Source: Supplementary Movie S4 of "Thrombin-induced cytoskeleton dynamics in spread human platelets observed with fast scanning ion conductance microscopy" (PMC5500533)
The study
The authors isolate platelets from healthy volunteers, let them spread on a culture dish, and use SICM, a non-contact scanning probe method, to follow the surface shape of live platelets under activating agonists and cytoskeleton or motor protein inhibitors.

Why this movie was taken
It is part of the inhibitor tests. Three platelets, already spread and stimulated with thrombin (0.5 U/mL unless stated otherwise), are each imaged before and after a drug is added at t = 0: (a) cytochalasin D, 10 µM, actin polymerization inhibitor; (b) ciliobrevin D, dynein inhibitor (50 µM in the movie legend, 100 µM in the figure legend); (c) EHNA, 1 mM, broad-spectrum dynein inhibitor. A label such as "+Cyto-D" marks drug presence. There is no fluorescence: colour is height, from dark blue (lowest) through brown to white (1.0 µm). Printed clocks differ: a, -7 to 17 min; b, -6 to 17 min; c, -5 to 13 min. Images take about 17 s on average. Scale bar 2 µm.

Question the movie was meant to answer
Does each inhibitor alter the shape of the platelet or the movements of its edge and surface, and if so how, when and where?

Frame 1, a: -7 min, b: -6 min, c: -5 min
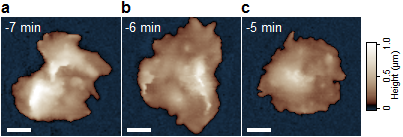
Three human platelets, anucleate cell fragments activated by thrombin, lie spread as thin sheets about 7-10 µm across, before any drug. From other work, thrombin acts through PAR1 and PAR4 to raise calcium and activate Rho-family GTPases. Arp2/3- and formin-driven actin assembly then pushes out lamellipodia and filopodia, integrins anchor the sheet, and myosin II pulls granules and cytoskeleton toward the centre. A microtubule coil, on which dynein and kinesin work, supports the resting disc and is rearranged on activation.

The inhibitors ask which of these machines still drives shape after spreading: cytochalasin D caps growing actin ends (a), while ciliobrevin D (b) and EHNA (c) block dynein, EHNA less selectively.

Each platelet is already asymmetric. Platelet a is lobed, with a steep mound near one margin and a second ridge between its lobes. Platelet b carries a narrow crest along one side and a raised flap at the opposite margin, probably actin-supported membrane ruffles; the flap's abrupt steps may partly reflect membrane moving during the scan. Platelet c is rounder, with a broad central mound, probably gathered organelles and cytoskeleton, and short marginal points resembling filopodia or retraction remnants. One frame cannot show whether these structures are moving, so the pre-drug minutes must supply that baseline.

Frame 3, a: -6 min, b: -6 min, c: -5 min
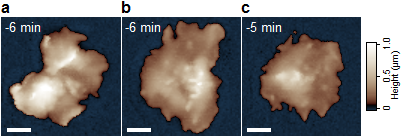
Thrombin-activated platelets keep rebuilding their edges after spreading, and with no drug present this is the baseline for the inhibitors. Over two scans, probably well under a minute, platelet b's marginal flap shifts inward as a low fold and then merges into the sheet. A new raised flap appears on its opposite margin and is gone one scan later, with the edge there drawn back. Such short lives support the ruffle reading: probably, actin pushes up poorly anchored edge, which folds back and is carried inward.

Platelet a does the same beside its mound: the margin there first lifts a low rim, about 0.3 µm high, which by the next scan stands about 0.6-0.7 µm. It also notches its opposite margin and reshapes its inter-lobe ridge, while its mound loses its steep outer face and its tallest part shifts inward by about 0.7 µm. The thick body is therefore remodelled on the same time scale as the edge.

Platelet c's smooth lower margin becomes scalloped. Its points reach beyond the old edge while the bays between them withdraw, so local protrusion and retraction run side by side, probably through actin growth at the tips and actomyosin tension between adhesions. Its mound stays roughly in place, as does a small bump on b, possibly an underlying granule.

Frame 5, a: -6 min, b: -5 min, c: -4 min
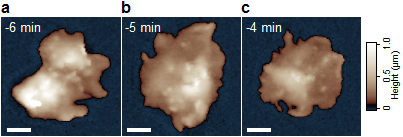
Still without drug, the platelets complete ruffle cycles and also remodel their thick regions. Platelet b lifts a narrow rim along its lower margin. One scan later that edge has drawn back and a soft mound lies just inside it, supporting the earlier idea that lifted membrane folds inward, probably on retrograde actin flow. Meanwhile b fills the notch beside its crest, so protrusion and retraction swap places along one margin.

Platelet c's spiky lower edge becomes rounded lobes as the bays fill in, one lobe almost enclosing a bare gap. This favours sheet-like, probably Arp2/3-driven, growth between the points. Its mound also flattens, perhaps as contents spread or tension eases.

Platelet a splits its right lobe into blunt fingers. At its tapering margin, the tall rim now lies further in while the lower part of that edge draws back by about a micrometre. One scan later rim and mound form one saturated mass ending in an abrupt step. The mound's apparent extension is thus probably the arriving ruffle fold merging with it, although movement during the scan may sharpen the step. Such large swings without drug mean that later height changes alone will not prove a drug effect.

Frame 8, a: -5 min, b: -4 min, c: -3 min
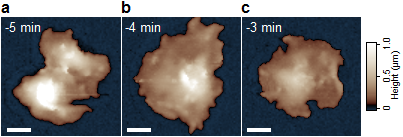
Before any drug, the platelets can gather their thick material inward while their thin margins keep growing, probably through actomyosin contraction working alongside actin-driven spreading. In platelet a, the mound that had stretched toward the tapering margin pulls back over three scans into a compact dome that saturates the 1.0 µm scale. Its extension was therefore brief. Fluid or organelles pushed inward could also raise the dome, since height alone does not reveal the contents. The marginal ridge on a's upper lobe shifts inward as the edge behind it recedes, again fitting a ruffle carried centrally, while its blunt fingers fuse into a broader lobe.

Platelet b's central peak sharpens as its side crest fades. Its notched margin fills out within one scan, yet the opposite, smooth margin becomes scalloped. Platelet c closes its nearly enclosed gap, then briefly raises a ruffle on another margin, where the edge withdraws into a bay one scan later.

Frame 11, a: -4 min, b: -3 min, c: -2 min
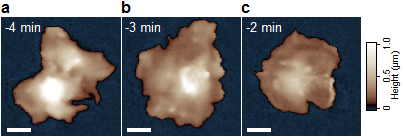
Still before any drug, the platelets show how uneven anchorage may shape retraction. In platelet a, the sheet between its lobes draws back while a narrow, hooked finger stays behind with its tip almost fixed. This suggests a retraction fibre held by integrin adhesion rather than a growing filopodium. The tall dome rounds up and shifts about half a micrometre inward, consistent with continued actomyosin gathering.

Platelet c raises a rim along one lobe, which stays up for three scans as that edge slips steadily inward. This ruffle outlasts the earlier ones, so ruffle lifetime varies even without inhibitor. Elsewhere c's notch fills, and a sharp point extends and is then absorbed into a smooth margin, probably as lamellipodial actin fills in beside it.

Platelet b's margin notch deepens almost to the central mound, then largely refills within one scan. The tallest part of b's mound shifts from crescent to compact peak to arc, so contents or cortex rearrange while the mound itself stays put.

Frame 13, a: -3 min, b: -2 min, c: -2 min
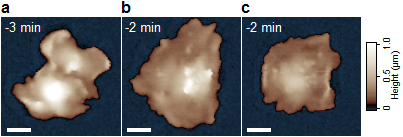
Still before any drug, the platelets recycle their edges, and retracted margins can spread again from old anchor points. Platelet a's hooked finger keeps its tip nearly in place while a thin sheet fills the bay beside it. This supports the anchored-fibre reading and suggests that lingering adhesions guide new lamellipodial actin.

Platelet a also lifts faint rims on its upper and lower-left lobes. One scan later these are taller folds set inside the margin, while a new rim rises on the right lobe as its tip draws back slightly. Ruffles therefore form at several separate sites, consistent with local control.

In platelet c, the long-lived ruffle fades while thin sheet extends beyond it, so a ruffle need not end in net retraction. Another low rim appears on c's opposite margin.

Platelet b draws in the corners of one side by more than a micrometre while the margin between them pushes out to a point. Its scalloped opposite edge straightens, and its central peak breaks into smaller peaks.

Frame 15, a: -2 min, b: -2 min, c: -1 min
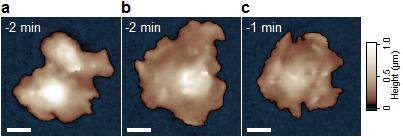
Still before any drug, platelet a carries its folded edge into the thick body, the clearest support so far for inward transport of ruffles. The lower-left fold first sharpens into a tall, narrow ridge closer to the dome, then sinks into a low shoulder beside it. The upper lobe's folds give way to one long ridge joined to the inter-lobe ridge, and the right lobe's rim becomes an inner patch and fades as that lobe's tip flares outward. Retrograde actin flow and myosin pulling could both do this.

Platelet c's two opposite rims likewise become soft inner bumps, then fine, scattered folds, while its square outline turns jagged. One lower notch keeps its place and deepens as a point extends beside it, perhaps marking poor anchorage.

Platelet b opens a wide lower-left bay and largely refills it one scan later. Its small side peak stays put while sheet grows beyond it, so that part of the body is probably mechanically separate from the moving edge.

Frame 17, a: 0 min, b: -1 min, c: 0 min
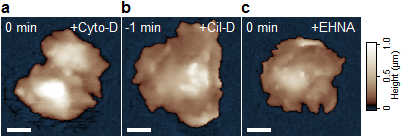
The drugs have only just been added, and all three platelets still reshape their margins with the baseline machinery. Platelet a advances sheet into the bay between its upper and right lobes, merging them, so actin assembly there either continued up to cytochalasin D's arrival or has yet to be blocked. Its sharp inter-lobe ridge broadens into a smooth plateau and its dome lengthens. This could be an early softening of the actin cortex, but similar flattening occurred before drug, more time separates these scans, and scan streaks suggest disturbance during addition.

Platelet b raises rims on its right and lower margins. It then fills the notch between its right-hand lobes into a nearly straight edge, while the lower rim broadens into an inner fold and its lower-left corner draws back. Platelet c fills its upper notches into a smooth arc, then lifts a tall ruffle there as that edge slips inward, while points remain along its lower margin. Ruffling is therefore intact at the start of both dynein-inhibitor tests; no drug effect can yet be assigned.

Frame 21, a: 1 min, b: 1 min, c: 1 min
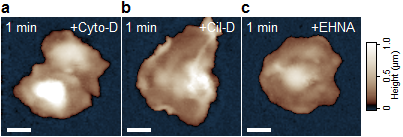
Cytochalasin D has probably stalled platelet a's edge almost as soon as it arrives. The area its edge gains and loses between scans falls from about 3.2 µm² before drug to 1.5 µm² across the first two scans in drug and then to about 0.9 µm². No new rim rises, which fits capped actin ends starving protrusion and ruffling. The dome's saturated top broadens by more than half, so thick material still redistributes, perhaps because residual myosin tension or a weakened cortex lets contents gather there.

Platelet b still ruffles in ciliobrevin D but is already losing ground: edge exchange roughly halves and the footprint shrinks by about a tenth within a minute, with loss about twice gain. Its right margin draws in and lifts a rim, which joins the central mound, while a straight ridge lengthens from the peak toward the raised upper-right corner, probably a fold under tension. New rims then rise along the upper-left and lower margins.

In EHNA, platelet c rounds its spiky edge and smooths the fine bumps on its surface. A small ruffle lifts on its left margin and, one scan later, a low ridge lies nearer the mound. Its edge exchange also eases, from about 3.6 to 2.5 µm² per scan. Ruffling therefore persists briefly in both dynein-inhibitor tests while turnover starts to fall.

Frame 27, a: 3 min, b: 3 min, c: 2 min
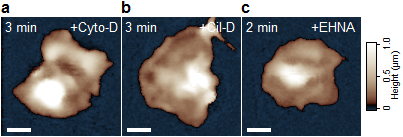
Cytochalasin D now separates two processes in platelet a: edge renewal stays nearly stopped, while the interior keeps rearranging. Between the dome and the upper lobe a hollow opens, its floor falling from about 0.5 µm to 0.15 µm in some two minutes. The broad plateau there becomes an arc with thicker ends toward the upper and right margins, and the dome grows rounder. No new ruffle accompanies this. Probably, residual myosin tension pulls apart an actin network that can no longer be replenished, and contents shift to either side.

In ciliobrevin D, platelet b's upper-left ruffle broadens inward and fades, and the edge then quietens to about 1 µm² of exchange per scan, a quarter or less of baseline. Its upper-right corner narrows to a neck bearing a thin process that changes angle between scans, suggesting a loosely attached filopodium or retraction fibre. A tall bump rises and persists on the right margin, while a small pit deepens on the opposite side.

In EHNA, platelet c leaves its baseline. Its edge draws in with little regrowth, the footprint falling from about 34 to 30 µm², and exchange drops below 1 µm² per scan, as low as in platelet a. The mound gathers from about 0.8 to 1.0 µm, taller than at any time before drug. Protrusion probably fails while inward pull continues, though this does not show that dynein is the target.

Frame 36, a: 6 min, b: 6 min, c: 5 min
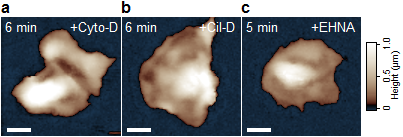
Under cytochalasin D, platelet a's thick material spreads without edge renewal. The dome lengthens toward the tapering margin and stays long, whereas its similar pre-drug stretch was quickly pulled back. The first hollow's floor settles near 0.1 µm and lengthens into a groove, a second hollow opens beside the dome and then partly refills, and the margin at the groove's end draws into a bay. No ruffle rises. Probably, a weakened cortex lets contents flow outward while residual myosin tension thins the network between. The right tip sharpens slightly, which could be passive pulling rather than growth.

In ciliobrevin D, platelet b's thin process disappears early, leaving a pointed corner, and its peaks merge into one broad mound. A small lower-left swelling rises and fades, but edge exchange stays near 0.75 µm² per scan, so the slowing begun at about 2 min has become near standstill.

In EHNA, platelet c keeps its lobes and points almost in place, with no ruffle, and its footprint holds near 29.5 µm². The shrinkage of the first minutes has therefore stopped, leaving a taller, broader mound. Dynein loss could cause this, but EHNA is not selective for dynein in cells [PMC5478271]. It also inhibits adenosine deaminase and PDE2, and raised cyclic nucleotides restrain platelet activation [PMC5855834].

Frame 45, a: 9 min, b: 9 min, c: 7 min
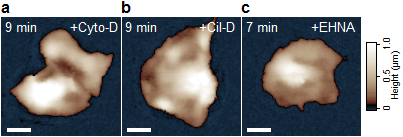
The edges of all three platelets stay nearly still, while their thick interiors move slowly. In companion recordings from this study, thrombin-treated platelets without inhibitor, or given blebbistatin, Y-27632, nocodazole or a kinesin inhibitor, keep exchanging several square micrometres of edge per scan for at least ten minutes. Here exchange is about 0.6-0.8 µm², close to that of a formaldehyde-fixed platelet. Fading thrombin activation or the act of adding a drug is therefore an unlikely cause.

Under cytochalasin D, platelet a's outline shifts only by tenths of a micrometre: its tapering tip lengthens slightly as the right tip shortens. The dome grows a shoulder toward the groove, but the groove's floor stays near 0.1 µm, so the thinned region is stable.

In ciliobrevin D, platelet b's right margin smooths as its bump merges with the mound. Two other swellings grow nearly in place, from about 0.5 to 0.7 µm at the upper left and from 0.55 to almost 0.9 µm at the lower left. Such slow, lasting growth is unlike a ruffle cycle. Contents probably collect there while the sheet outside them stays thin.

In EHNA, platelet c's mound broadens while its peak drops slightly below 1 µm, and its marginal points stay put. Dynein loss could explain both slowdowns, but so could off-target effects: ciliobrevins need 50-100 µM for full inhibition, where selectivity is hard to achieve [PMC5478271].

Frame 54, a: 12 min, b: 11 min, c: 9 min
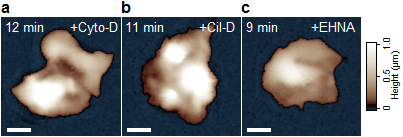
Late in ciliobrevin D, platelet b's slow thickening turns into a collapse that collects its contents into three rounded domes while its rim thins and pulls back. For over a minute the main mound and both swellings rise together and the outline shrinks only slightly. Then the upper-left swelling saturates the height scale almost in place, and the lower-left one moves nearly 1 µm inward as it peaks. The left rim sinks from about 0.2 to 0.1 µm and the margins begin to withdraw, the footprint falling from about 37 to 34.5 µm².

Probably, actomyosin drives contents and membrane from the rim into thick pockets. Fluid entry or blebbing through a weak cortex could also raise smooth domes: the volume below the 1 µm ceiling has risen by about a quarter since before drug. However, companion platelets given other inhibitors gain comparable visible volume without collapsing, so swelling alone is a weak explanation. Altered microtubule sliding after dynein loss is plausible, though the delay also fits drug toxicity or spontaneous contraction.

Platelet a, in cytochalasin D, keeps its outline and groove with only slight dome changes. In EHNA, platelet c's mound broadens and softens while its edge stays fixed, so the two dynein inhibitors now give different behaviour.

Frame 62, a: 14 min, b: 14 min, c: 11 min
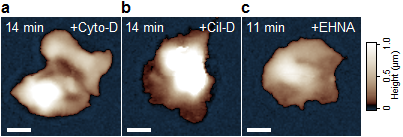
In ciliobrevin D, platelet b pulls its separate domes into one tall mass, while much of the thin sheet around it stays attached. The lower-left dome sinks first and vanishes into the slope. The upper-left dome and main mound then widen, bridge within about a minute and fill the area toward the upper-right margin. As this happens, the lower lobe and left rim flatten to about 0.1 µm with ragged edges, and the right margin withdraws into a notch above a thin point. Even so, the footprint loses only about a tenth of its area.

Thinning at the rim as the centre rises favours inward redistribution over swelling alone, probably by actomyosin contraction while adhesions hold the footprint. Much of the mass now stands above the 1 µm ceiling, so total volume cannot be checked, and fluid entry or cortical failure remains possible. The three pockets were therefore a passing stage of this collapse. Whether dynein loss or drug toxicity triggers it is unresolved.

Platelet a's dome becomes more compact and its right tip blunts, with no ruffle, so cytochalasin D leaves limited inward gathering. In EHNA, platelet c stays nearly still, so the collapse is not shared by both dynein inhibitors so far.

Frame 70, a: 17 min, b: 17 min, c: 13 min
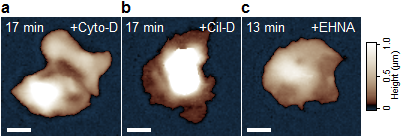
In ciliobrevin D, platelet b finishes its collapse by rounding its joined domes into one steep oval mass, which leaves a thin, ragged skirt about 0.1 µm high. The arm toward the upper-right margin withdraws, the sheet above it thins, and the right margin's notch deepens. The saturated area hardly changes, near 9 µm², so the mass now changes shape more than extent, and any further rise above 1.0 µm is hidden. The left and lower rim stays spread and the footprint holds near 31 µm², about five-sixths of its area at 9 min. Adhesions probably hold it after actomyosin has drawn contents inward. A low bump forms on the left skirt and fades within about two minutes, so small local movements continue.

Platelet a keeps its outline and groove with no ruffle, as expected if cytochalasin D blocks actin renewal. Platelet c stays spread in EHNA, its mound broad and slightly below its earlier peak.

Edge turnover thus ends low in all three, but only b collapses. Thrombin-treated platelets in companion recordings still turn over their edges at comparable times, so fading activation is an unlikely cause. With one platelet per drug and a shorter EHNA record, dynein loss still cannot be separated from off-target effects.

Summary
Thrombin-activated platelets stay spread by continually rebuilding a thin edge around a thick centre. From other work, actin assembly pushes the edge out, integrins anchor it and myosin II pulls inward. Before drug, all three platelets advanced, withdrew and ruffled within one or a few scans, exchanging about 3-5 µm² of edge per scan. Several folds moved inward, most clearly in platelet a at about -6 and -2 min, probably on retrograde actin flow, and the thick bodies also changed shape.

After cytochalasin D, platelet a's edge nearly stopped within the first scans (0-1 min) and no new ruffle rose. Its interior kept moving: a hollow opened by 3 min, became a groove by 6 min and persisted to 17 min.

In ciliobrevin D, platelet b ruffled for about a minute while its footprint shrank by about a tenth, and its edge was quiet by 2-3 min. Two swellings then grew slowly from about 6 min. From about 10 min it gathered into three domes, which merged by 14 min into a tall mass ringed by a thin, ragged skirt.

In EHNA, platelet c ruffled until about 1 min, then drew in its edge and raised its mound to about 1 µm. It held its outline almost fixed from about 3 to 13 min while the mound slowly broadened.

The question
The movie answers partly. The change after each drug is clear, but its molecular cause is not. With cytochalasin D, edge movement and ruffling stop within about a minute while the interior deforms, mostly by 6 min (compare -4, 0, 3, 6 and 17 min). With ciliobrevin D, the edge slows by 2-3 min, then the platelet collapses centrally from 10 to 17 min (compare -2, 3, 9, 11 and 17 min). With EHNA, the edge draws in and freezes by about 3 min without collapse (compare -2, 1, 3 and 13 min). Thrombin-treated platelets in companion recordings, without inhibitor or with myosin II, ROCK, microtubule or kinesin inhibitors, keep moving their edges far longer, so the freezing is probably a drug effect. Actin's role in edge renewal is well supported. Dynein's is less so: both dynein inhibitors slow the edge, but they diverge later, EHNA is non-selective and ciliobrevin D is hard to keep selective at 50-100 µM [PMC5478271]. EHNA's record is also shorter, and there is one platelet per drug with no matched vehicle control.

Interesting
1. Platelet b's centre collapsed while about five-sixths of its 9-min footprint stayed attached (10-17 min). Adhesion and central contraction may be separable. The pattern is clear; contraction is only probable, since saturated height leaves swelling or blebbing possible. Test with blebbistatin before ciliobrevin D, an extended height range to measure volume, and integrin and myosin imaging.

2. Platelet a's interior developed a lasting groove although its edge was nearly still (3-17 min). Its floor fell from about 0.5 to 0.15 µm by 3 min and then held near 0.1 µm. Residual myosin may pull apart a network that cannot be replenished. I am sure of the groove, unsure of the mechanism. Test with cytochalasin D with and without blebbistatin, imaging actin and granules, followed by washout.

3. Platelet c lost about a tenth of its footprint and raised its mound within three minutes of EHNA, then kept its points and bays for about ten minutes. Protrusion may have stopped before inward pull did. The sequence is clear; a dynein link is weak. Test with vehicle controls, selective PDE2 or adenosine deaminase inhibitors, cAMP and cGMP measurements, and washout.

